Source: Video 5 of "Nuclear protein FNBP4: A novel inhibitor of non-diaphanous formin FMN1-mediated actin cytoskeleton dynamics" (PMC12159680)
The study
The authors use purified proteins in vitro to ask whether FNBP4, a WW-domain protein known from earlier work to bind the formin FMN1, affects what FMN1 does to actin. FMN1 is a non-diaphanous formin, a family of proteins that nucleate and elongate actin filaments.

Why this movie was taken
It is one of a set of TIRF microscopy movies comparing actin alone, actin with FMN1 or FNBP4 fragments, and combinations. Here 50 nM FH1-FH2 FMN1 (mouse, C-terminal fragment) was preincubated with 400 nM WW1-WW2 FNBP4 (human, N-terminal fragment), then mixed with monomeric rabbit muscle actin (2 µM before dilution into TIRF buffer). There are no cells. Rhodamine-phalloidin labels filamentous actin, shown as white on dark. The coverslip was coated with poly-L-lysine. Single panel; one image every 10 s for 10 min (61 time points); the printed clock runs from 00:00 to 10:00 (min:s). Scale bar 10 µm.

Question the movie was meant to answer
When both protein fragments are present, how many actin filaments appear in the field over 10 minutes, and how do they change?

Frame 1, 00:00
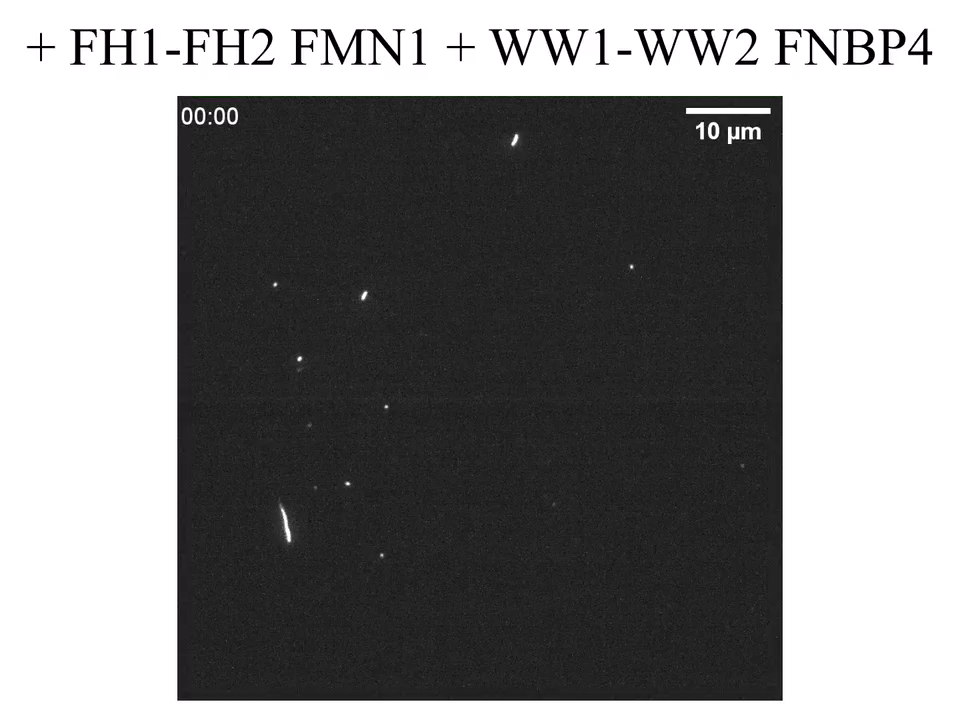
This is a minimal actin-assembly system in which purified monomers must form filaments on their own or with a formin's help. Spontaneous nucleation is slow because actin dimers and trimers fall apart easily. In formins generally, a dimer of FH2 domains stabilizes these early assemblies and then stays on the fast-growing barbed end, while the proline-rich FH1 domain recruits profilin-actin; no profilin is listed here. WW domains bind proline-rich sequences, so FNBP4 probably docks on FH1. With an eightfold molar excess of the FNBP4 fragment, the experiment asks whether that binding leaves FMN1's nucleation and elongation intact, weakens them or enhances them.

Little polymer is on the surface at clock zero: one filament about 5 µm long, two rods of 1–2 µm, and roughly ten puncta in a field about 70 µm wide. The puncta may be very short filaments, but small aggregates would look the same. The longer filament must have assembled before imaging began, since mixing preceded the first frame. Rhodamine-phalloidin reports polymer rather than monomer, and also stabilizes it. Poly-L-lysine holds filaments down, so new signal could mean growth in place or landing from solution. One frame cannot show whether FNBP4 is inhibiting FMN1; that needs the time course and the companion conditions.

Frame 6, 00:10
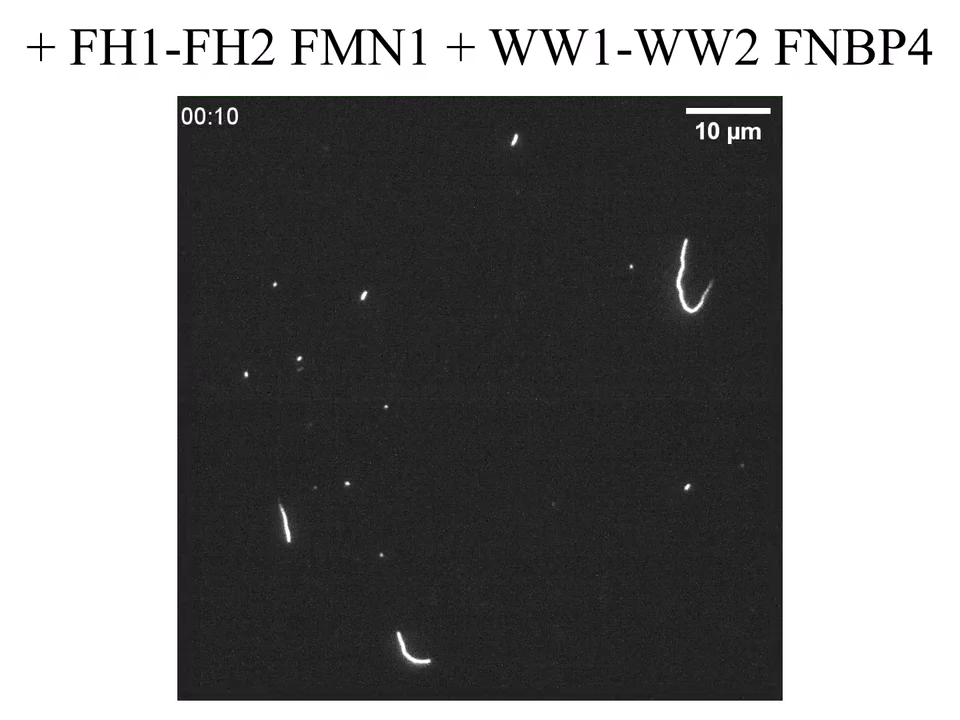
Filaments are arriving on the surface already assembled, which settles part of the growth-or-landing question. Within 10 s an actin filament about 13 µm long, bent into a U, and another of about 6 µm appear where there was no polymer before. Growing 13 µm in place would take nearly 500 subunits per second, whereas a free barbed end in at most 2 µM actin is known to add roughly 20–25 per second, or about 0.6 µm in 10 s. Both filaments therefore almost certainly polymerized in solution and were then caught by poly-L-lysine. The long one fades toward one tip, probably because that end is still settling into the thin TIRF layer.

Two new compact spots also attach, while the original 5 µm filament and the short rods show no clear lengthening. Slow growth could be missed over 10 s, so this does not yet show that elongation is blocked. Filament counts here reflect capture as well as nucleation, and cannot reveal whether FMN1 made these filaments.

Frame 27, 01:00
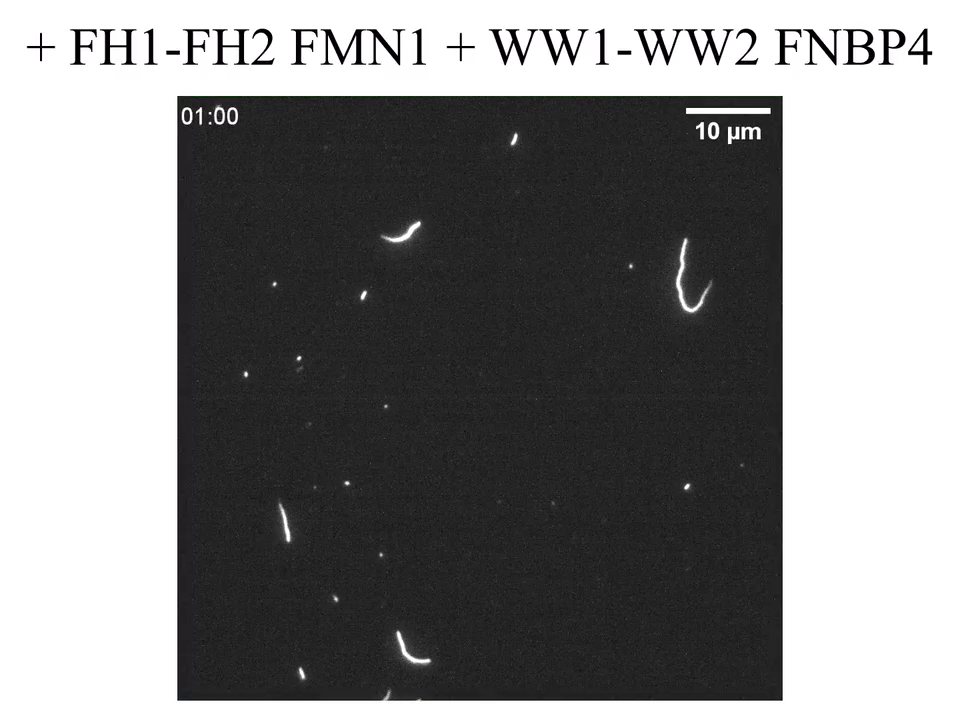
Actin polymer keeps reaching the surface ready-made, while filaments already bound there do not visibly grow. A curved filament about 5 µm long and a rod of about 1 µm attach between 00:20 and 00:30, then keep their lengths. By 01:00 a short spot and part of a filament at the field's lower edge have joined them.

The U-shaped filament and the two earlier filaments are also unchanged over 50 s. Freely growing barbed ends in 2 µM actin would add roughly 3 µm in that time, so elongation here is much slower or stalled. Dilution may have left little free monomer, poly-L-lysine may hinder the ends, or FMN1 may be slowing them, as formins can without profilin. The movie cannot assign this to FNBP4.

The U's faint tip has stayed faint, so my suggestion that it was still settling looks weak; it may be held off the surface, or a bundle may thin there.

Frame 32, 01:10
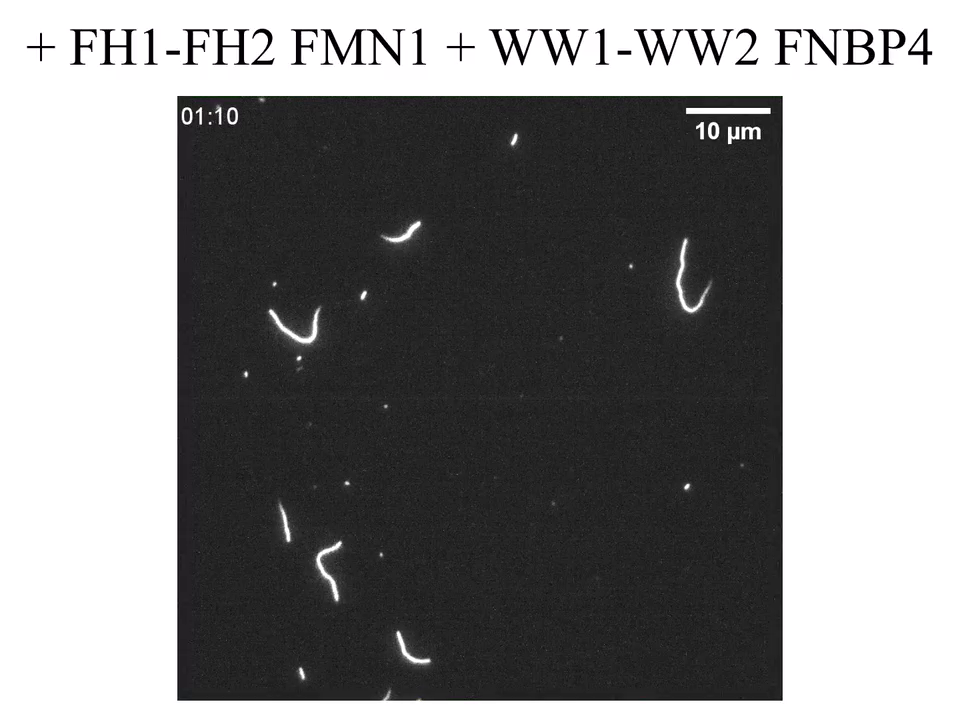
Two more long filaments settle from solution onto the surface, one V-shaped and about 10 µm long, the other sharply kinked and about 9 µm. Making either in place within 10 s would take over 300 subunits per second, far above free barbed-end growth, so these also polymerized before capture.

The kinked filament probably landed in two steps: one of its ends sits where the short spot attached by 01:00. That spot, which I counted as a separate arrival, was perhaps this filament's tethered tip, with the rest still beyond the TIRF layer. A filament landing across an unrelated spot would look the same. Actin is stiff over roughly 10 µm, so such tight bends are probably held by multiple poly-L-lysine contacts.

Filaments already bound still show no clear lengthening. Polymer on the surface has risen noticeably in one interval, but through uneven capture, so the jump says nothing about a change in FMN1 or FNBP4 activity.

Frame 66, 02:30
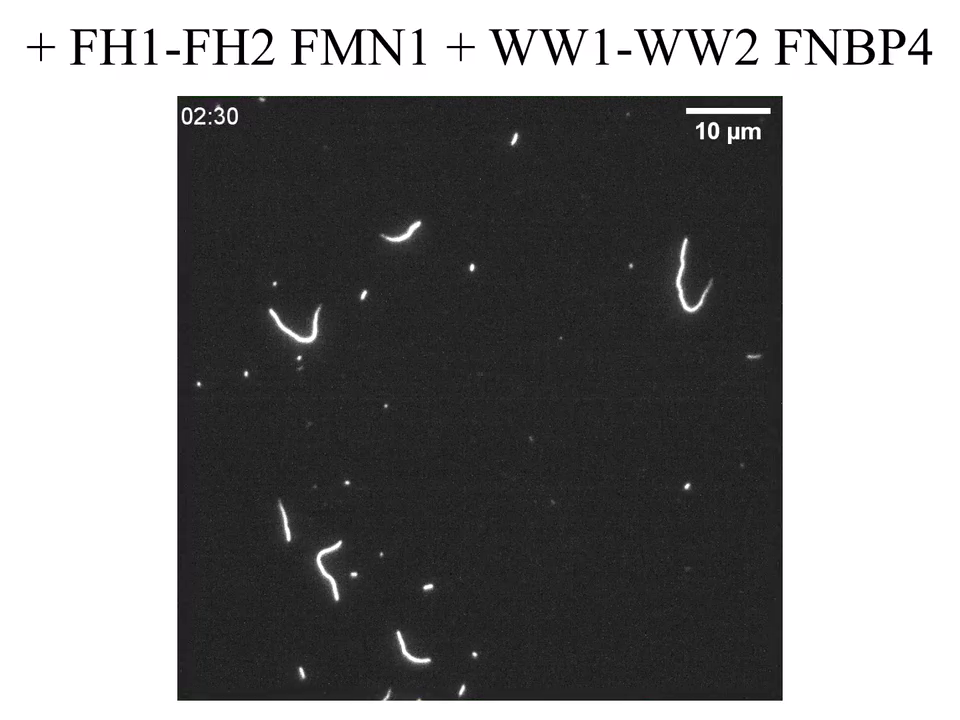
The surface keeps collecting actin, but over these 80 s only short pieces arrive. Seven spots or rods, none longer than about 2 µm, attach at intervals: two by 01:20, two by 01:30, then single arrivals at 01:40, 02:10 and 02:30. The last is dim, probably because it is not yet fully within the TIRF layer.

Unlike the long filaments, a 1 µm rod could almost form in place within 10–20 s, so its size cannot separate surface nucleation from capture. What follows favours capture: the pieces bound by 01:30 stay the same length for a minute, whereas a freely growing filament would add about 3.5 µm. FMN1-nucleated seeds that stalled immediately would look similar, and the roundest spots could be aggregates.

The long filaments neither lengthen nor shorten, so the short pieces did not break off them. Stable lengths fit scarce monomer or blocked ends, with phalloidin preventing disassembly. The rising count therefore still cannot be read as FMN1 nucleation rate, or as an effect of FNBP4.

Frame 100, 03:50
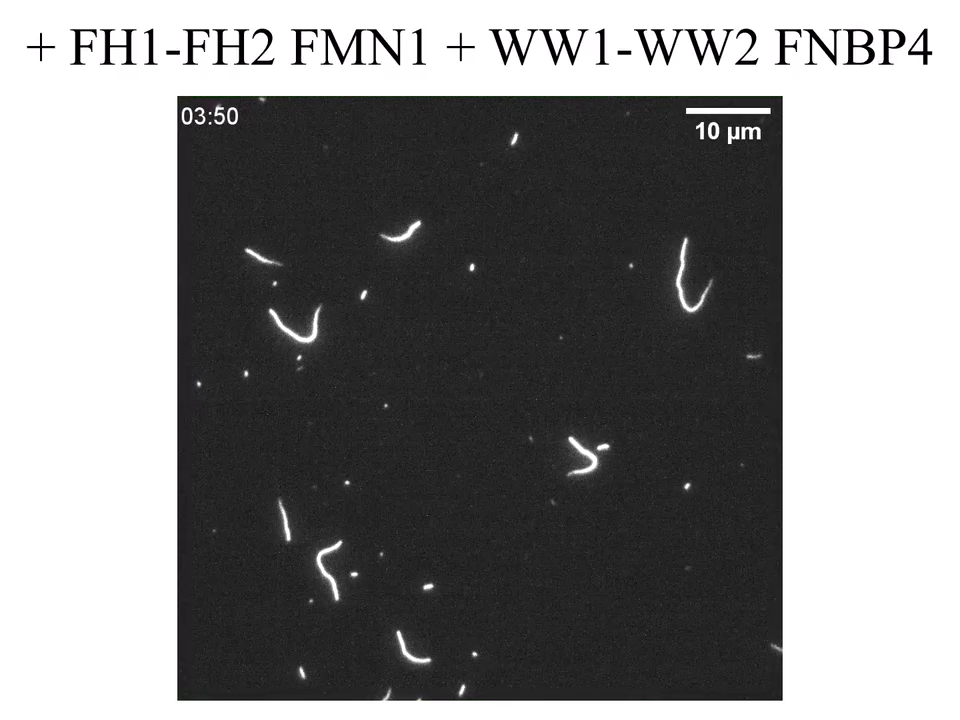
Assembled actin filaments are again reaching the surface, after a stretch when only short pieces arrived. Between 02:50 and 03:00 a hooked filament about 8 µm long and a rod of just over 1 µm attach together, almost touching at the bend. Arriving in the same interval suggests they came down as one object: perhaps one filament that snapped at the strained bend, or two that were tangled or lightly bundled. Breakage during landing would be another source of short pieces, so the rod need not be a separate nucleation event.

Part of a filament enters at the field's edge by 03:10, and one of about 4.5 µm lands whole between 03:40 and 03:50. Making it in place in that time would take over 160 subunits per second, far above free barbed-end growth. A small spot also binds by 02:40.

The hook holds its length for 50 s, as do the older filaments, so even newly captured actin is not visibly elongating. Whether FMN1 or FNBP4 contributes to this stall remains open.

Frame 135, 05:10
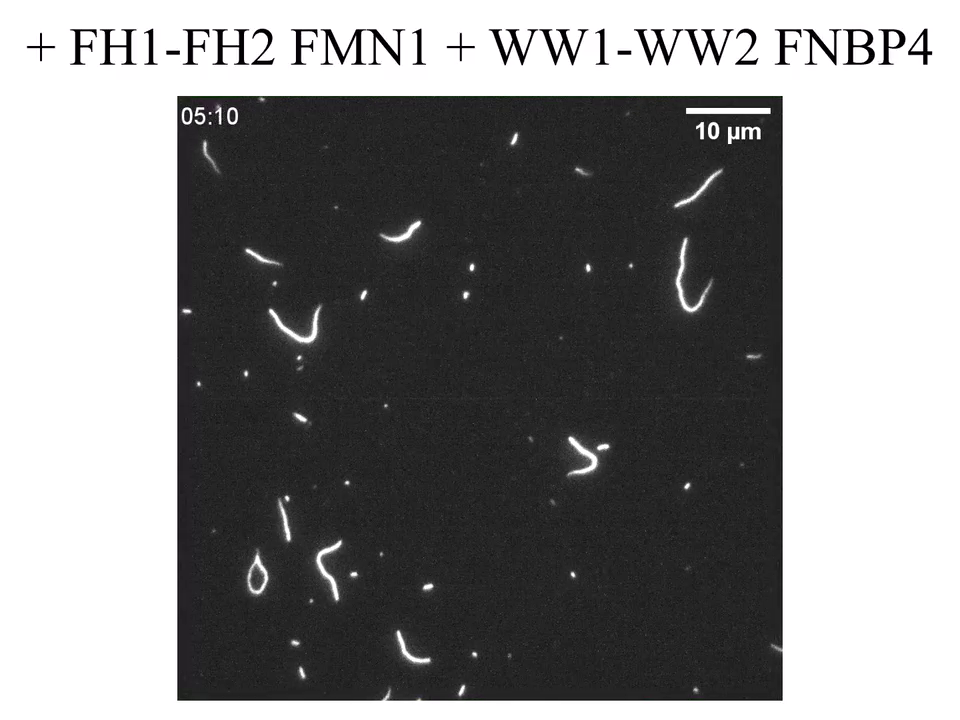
Actin polymer is still being captured from solution, and three filaments now show the landing in stages. At 04:50 a faint 3–4 µm stretch touches down near the kinked filament; by 05:00 it has brightened and become one side of a closed teardrop with a contour of about 11 µm. In-place growth would need nearly 300 subunits per second, so the rest almost certainly settled after the first contact. A tip of 1–2 µm bound at 05:00 likewise becomes a nearly straight 7 µm filament by 05:10, again too fast for polymerization. A third goes from a short piece at 04:00 to about 4 µm at 04:10, then stops.

A loop barely 2 µm wide strains stiff actin, so poly-L-lysine contacts, or ends that cross or stick together, must hold it. Formins sometimes bundle filaments, but FMN1 is not needed for this: in the companion movie with the FNBP4 fragment and no formin, a loop also closes in two steps over 10 s.

About ten spots and short rods also attach. The pieces bound by 04:10 do not lengthen over the next minute, so rising counts still accompany little or no visible elongation on the surface.

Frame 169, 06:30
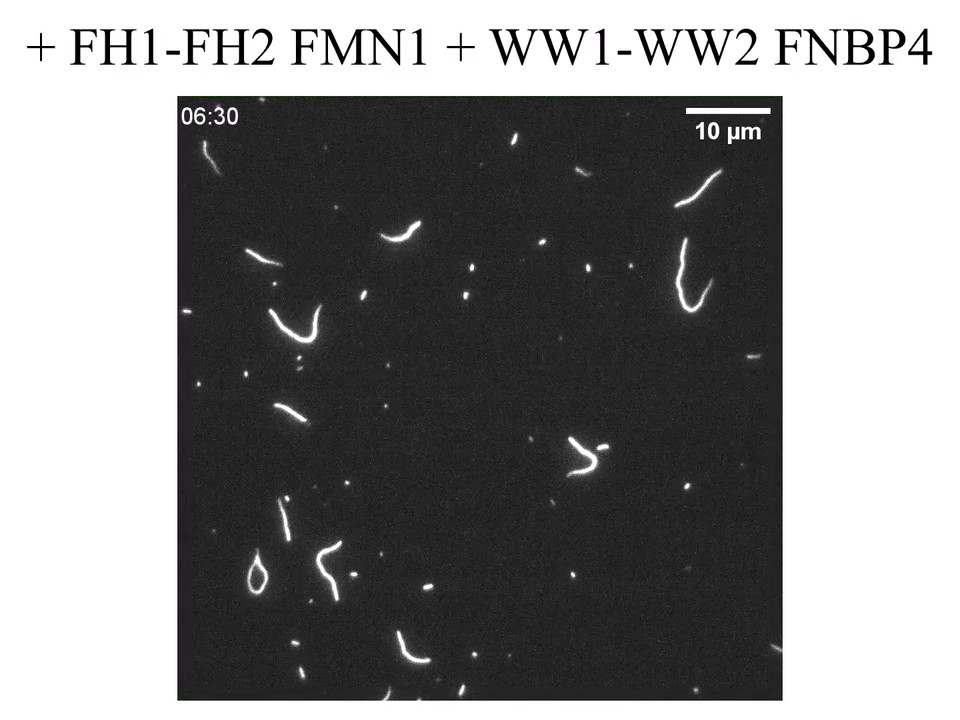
Capture of actin from solution has slowed, and the one bound piece that lengthens probably does so by settling rather than polymerizing. A short rod of about 1.5–2 µm reaches about 4 µm between 05:10 and 05:20, extending from one end, then holds that length for 70 s. Adding over 2 µm in 10 s would take roughly 80 subunits per second, about four times free barbed-end growth, and such growth should not stop at once. More likely the rod was the tethered end of a filament whose remainder then came down. End-to-end annealing with another landed filament would look much the same.

Otherwise only two or three small spots attach, one dim by 05:50 and a brighter one by 06:10. The surface is still mostly bare, so crowding is unlikely to explain the slowdown; fewer filaments may remain nearby in solution, or arrivals may simply be uneven. Older filaments neither grow nor shrink, so FNBP4's effect on FMN1 remains undetermined.

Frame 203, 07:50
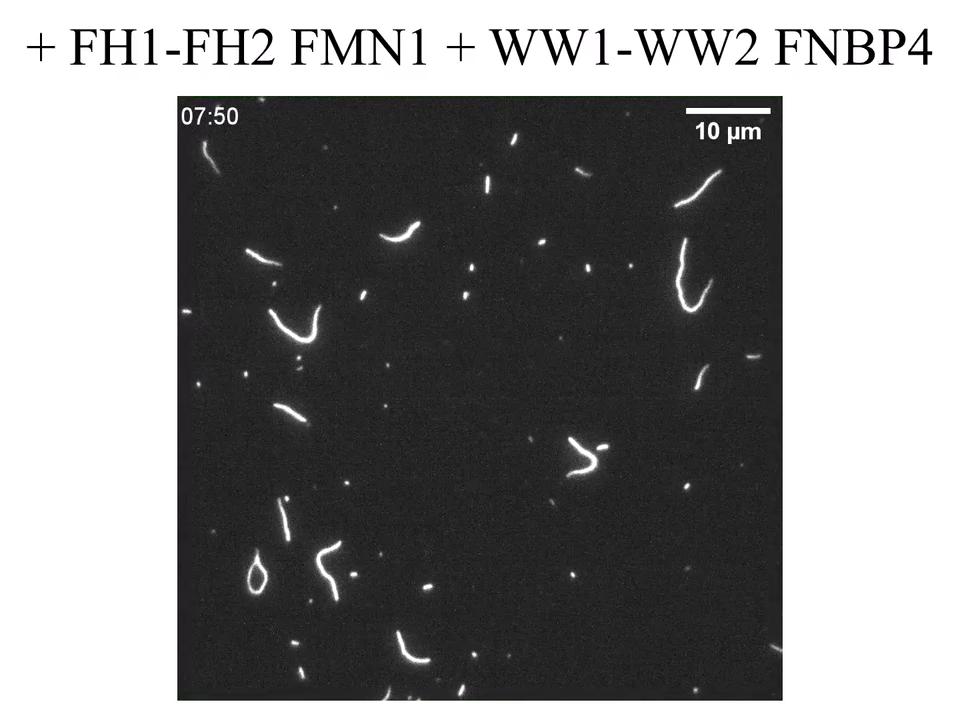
Capture of actin has lulled: from 06:30 to 07:30 no new filament or spot clearly appears, then two pieces attach together between 07:30 and 07:40. The larger, about 3 µm long and tapering toward one end, would need roughly 110 subunits per second to form in place in that time, about five times free barbed-end growth. The other, a rod just under 2 µm, would still need some 60–70. Both were therefore probably captured already assembled, and neither lengthens in the next 10 s.

Their arrival after a lull shows that solution still holds some polymer, favouring uneven delivery over complete exhaustion of the supply. The lull also gives no sign of steady nucleation on the glass, although the smallest nuclei could escape detection.

Bound filaments keep their lengths for 80 s, when free barbed ends in 2 µM actin would add nearly 5 µm. That strengthens the case for scarce monomer or hindered ends, without separating these from effects of FMN1 or FNBP4.

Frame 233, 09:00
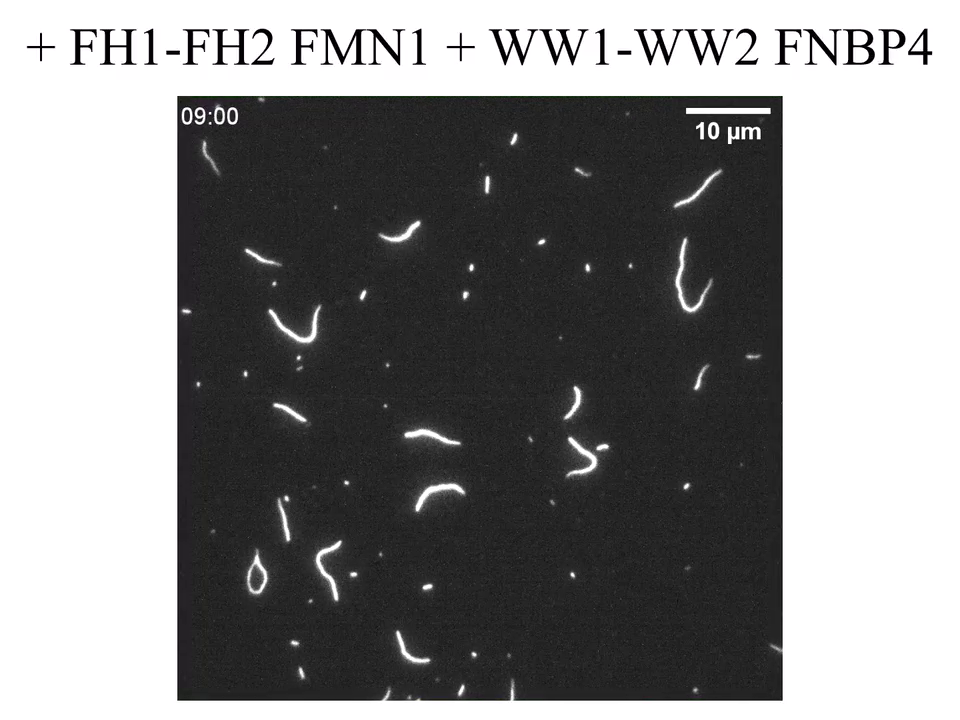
Solution still holds long actin filaments, and capture has picked up again after the lull. A filament about 6.5 µm long lands whole by 08:00, part of another enters at the field's lower edge by 08:20, and a curved one of about 4 µm binds between 08:50 and 09:00. A fourth comes down in stages: about 5 µm at 08:30, then about 7 µm at 08:40, extended from one end. That gain would need some 80 subunits per second, so settling again explains it better than polymerization.

The first arrival then keeps its length for a minute, as do older filaments. Late arrivals are no longer than those captured in the first 70 s, hinting that growth in solution has also slowed, though breakage and the small sample could hide it.

The filaments that landed at 08:00 and 08:30–08:40 carry the most rhodamine-phalloidin signal per unit length so far. Bleaching does not explain the contrast, because the older filaments have not dimmed. Two or more filaments bundled side by side, or closer contact with the glass, probably do. None of this isolates FNBP4's effect on FMN1.

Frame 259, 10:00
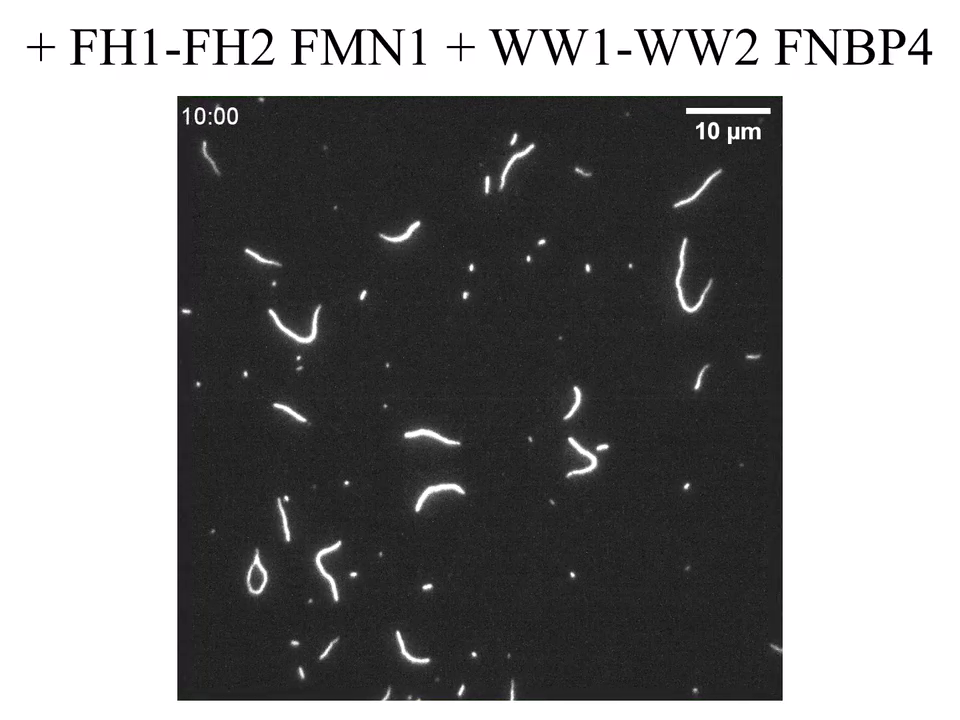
Solution is still delivering preassembled actin filaments in the final minute, while those already bound show no clear change in length. A spot attaches by 09:20, a filament of about 3 µm between 09:40 and 09:50, and a curved one of about 7 µm by 10:00. Making the last in place would take roughly 260 subunits per second. It lies between two short rods that keep their lengths and positions, so it did not grow out of either.

Over ten minutes the field goes from one filament longer than 2 µm to roughly 20, including those cut off at the edges, plus a few dozen short rods and spots. Nothing that bound has visibly left. The rise mostly records capture by poly-L-lysine; the filaments clearly formed in solution, but this movie alone cannot tell whether FMN1 nucleated them.

The companion movies help. Actin alone shows the same lack of elongation once bound, so the stall needs neither FMN1 nor FNBP4; depleted monomer or hindered ends are more likely. Actin alone also ends with a similar filament load, whereas FMN1 alone ends with about 60 filaments. FMN1's boost is thus missing here, as expected if FNBP4 inhibits it, with one field per condition.

